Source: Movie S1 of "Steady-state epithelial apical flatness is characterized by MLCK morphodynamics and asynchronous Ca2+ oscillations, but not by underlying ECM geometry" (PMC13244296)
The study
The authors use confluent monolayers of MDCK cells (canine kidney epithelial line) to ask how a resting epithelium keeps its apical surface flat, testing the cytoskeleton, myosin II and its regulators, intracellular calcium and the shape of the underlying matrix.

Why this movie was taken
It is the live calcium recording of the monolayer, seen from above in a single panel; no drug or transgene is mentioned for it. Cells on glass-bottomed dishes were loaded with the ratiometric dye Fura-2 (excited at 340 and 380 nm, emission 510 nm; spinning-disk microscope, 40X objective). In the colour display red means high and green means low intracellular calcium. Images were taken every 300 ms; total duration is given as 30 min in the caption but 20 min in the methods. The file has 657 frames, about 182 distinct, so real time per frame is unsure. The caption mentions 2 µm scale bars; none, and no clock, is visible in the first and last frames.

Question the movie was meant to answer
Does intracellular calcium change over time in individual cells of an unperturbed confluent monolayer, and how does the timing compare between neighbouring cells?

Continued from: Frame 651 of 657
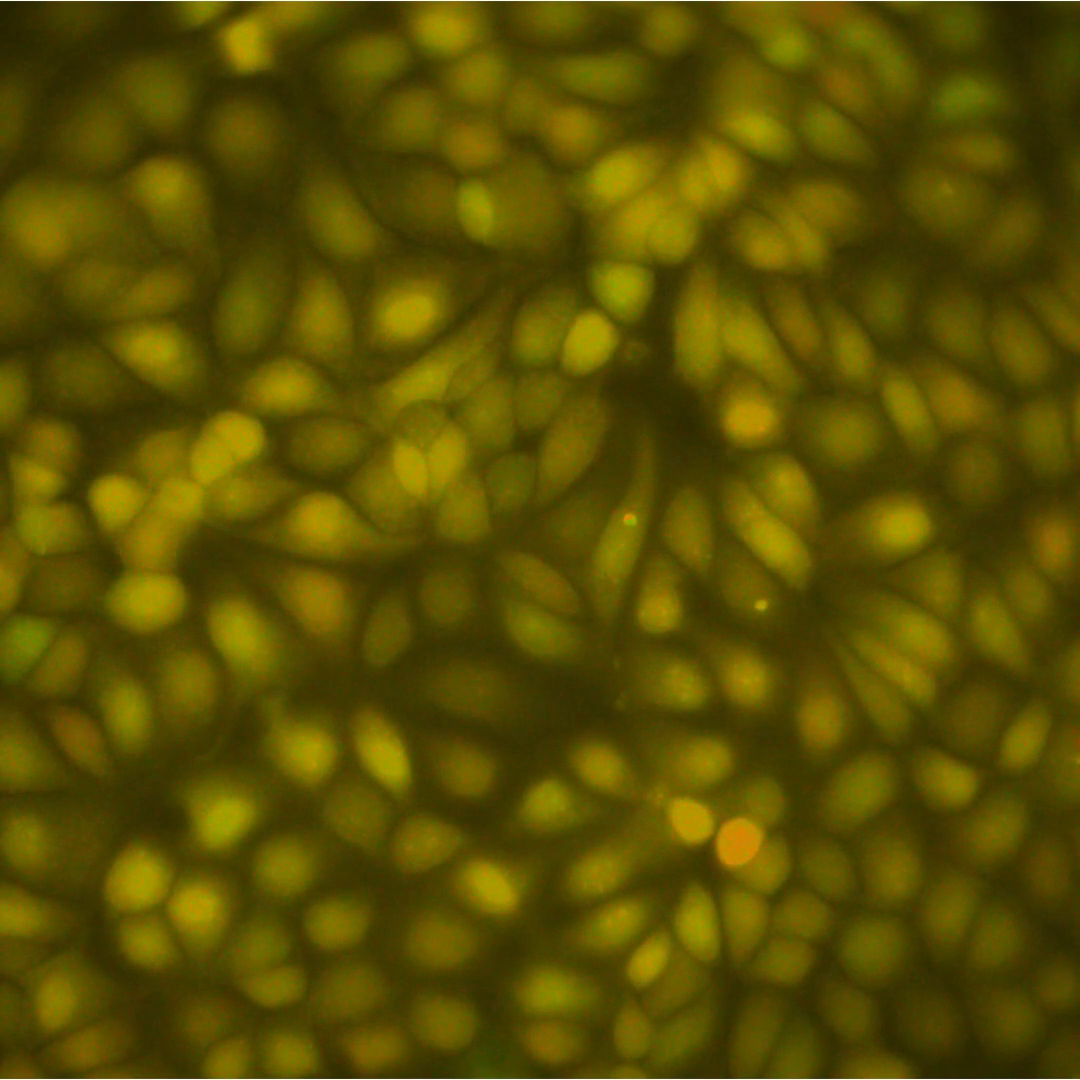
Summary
Each MDCK cell in this resting sheet keeps its own fluctuating cytosolic calcium, probably set by store release and membrane entry against SERCA and plasma-membrane pumps. Cells differed from their neighbours at frame 1, and by frame 47 some had exchanged high and low states without any known stimulus. Smaller swings around mid-level continued to frame 651, but the spread between cells narrowed by about a third from the first six images to the last six. Occasional cells became very high, the strongest at 2.6 times its usual displayed ratio (near the upper edge by frame 87), with others at about 1.4–2.1 times. They appeared at frames 77–241, 317, 437 and 497–617, with a lull at 347–421; all those above 1.6-fold came by frame 317. A small central cell fired twice (frames 151 and 437) and one near the upper right corner three times (511, 541, 601), so a transient is not a sign of lasting damage. No wave crossed the sheet, and outlines stayed nearly fixed.

The file holds only about 43 different images, each shown for about 15 frames. If they span the stated 20–30 min, one image represents 28–42 s, which conflicts with the stated 300 ms. One sample does not predict the next for most cells, so ordinary swings are probably shorter than the sampling interval, or include mismatch between the two exposures. The movie does not show apical height, myosin or calcium sources.

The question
Yes, calcium changes over time in individual cells of the unperturbed monolayer. In strong events the two dye signals moved in opposite directions, as Fura-2 should, and both halves of a cell changed together, so these are whole-cell changes rather than camera noise.

Neighbour timing is mostly asynchronous. Across 161 measured regions, nearby non-abutting cells were no more alike than distant ones. Abutting cells matched only very slightly (mean correlation about 0.05), and light spilling between touching cells may account for that. Cells next to a strong transient showed no average rise in the same image or the next two. The lower rounded pair matched best (correlation about 0.4), not beyond chance for the best of 49 pairs; it also swapped levels (frames 197–227) and split at 651. Possible local coordination in the upper middle (317), near the right edge (541–581) and left of the dim area (601–631) could be chance. Sampling this sparse cannot establish who led, measure delays or exclude a fast wave between images.

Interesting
First, strong transients leave a lasting undershoot. In all 13 measured events, leaving out the repeatedly firing upper-right cell, the displayed ratio over the next one to four images was below the cell's own median, on average about 9% low. The oval cell in the upper middle stayed low through four images after its transient at 317. Lingering calmodulin-activated pumping or store refilling could cause this. I am confident of the dip, but less sure that it is calcium. Calibrated ratios and pump inhibition would test it.

Second, outlines held, yet the firing cells dimmed: their combined dye signal fell by about 11% on average just after the peak and recovered over roughly five images, while surrounding cells kept theirs. Recovery argues against bleaching or lost dye. A brief change in cell height or volume is one guess, which would bear on apical shape; display processing is another. Separate 340 and 380 nm images, or calcium recorded with a volume marker and side views, would decide.

Third, in other MDCK work about one in ten calcium transients in a confluent sheet made the cell release prostaglandin E2, which activated PKA in its neighbours (PMC10945702). Neighbours that stay quiet in calcium here may therefore still receive a signal. A PKA reporter imaged with Fura-2 would test it.

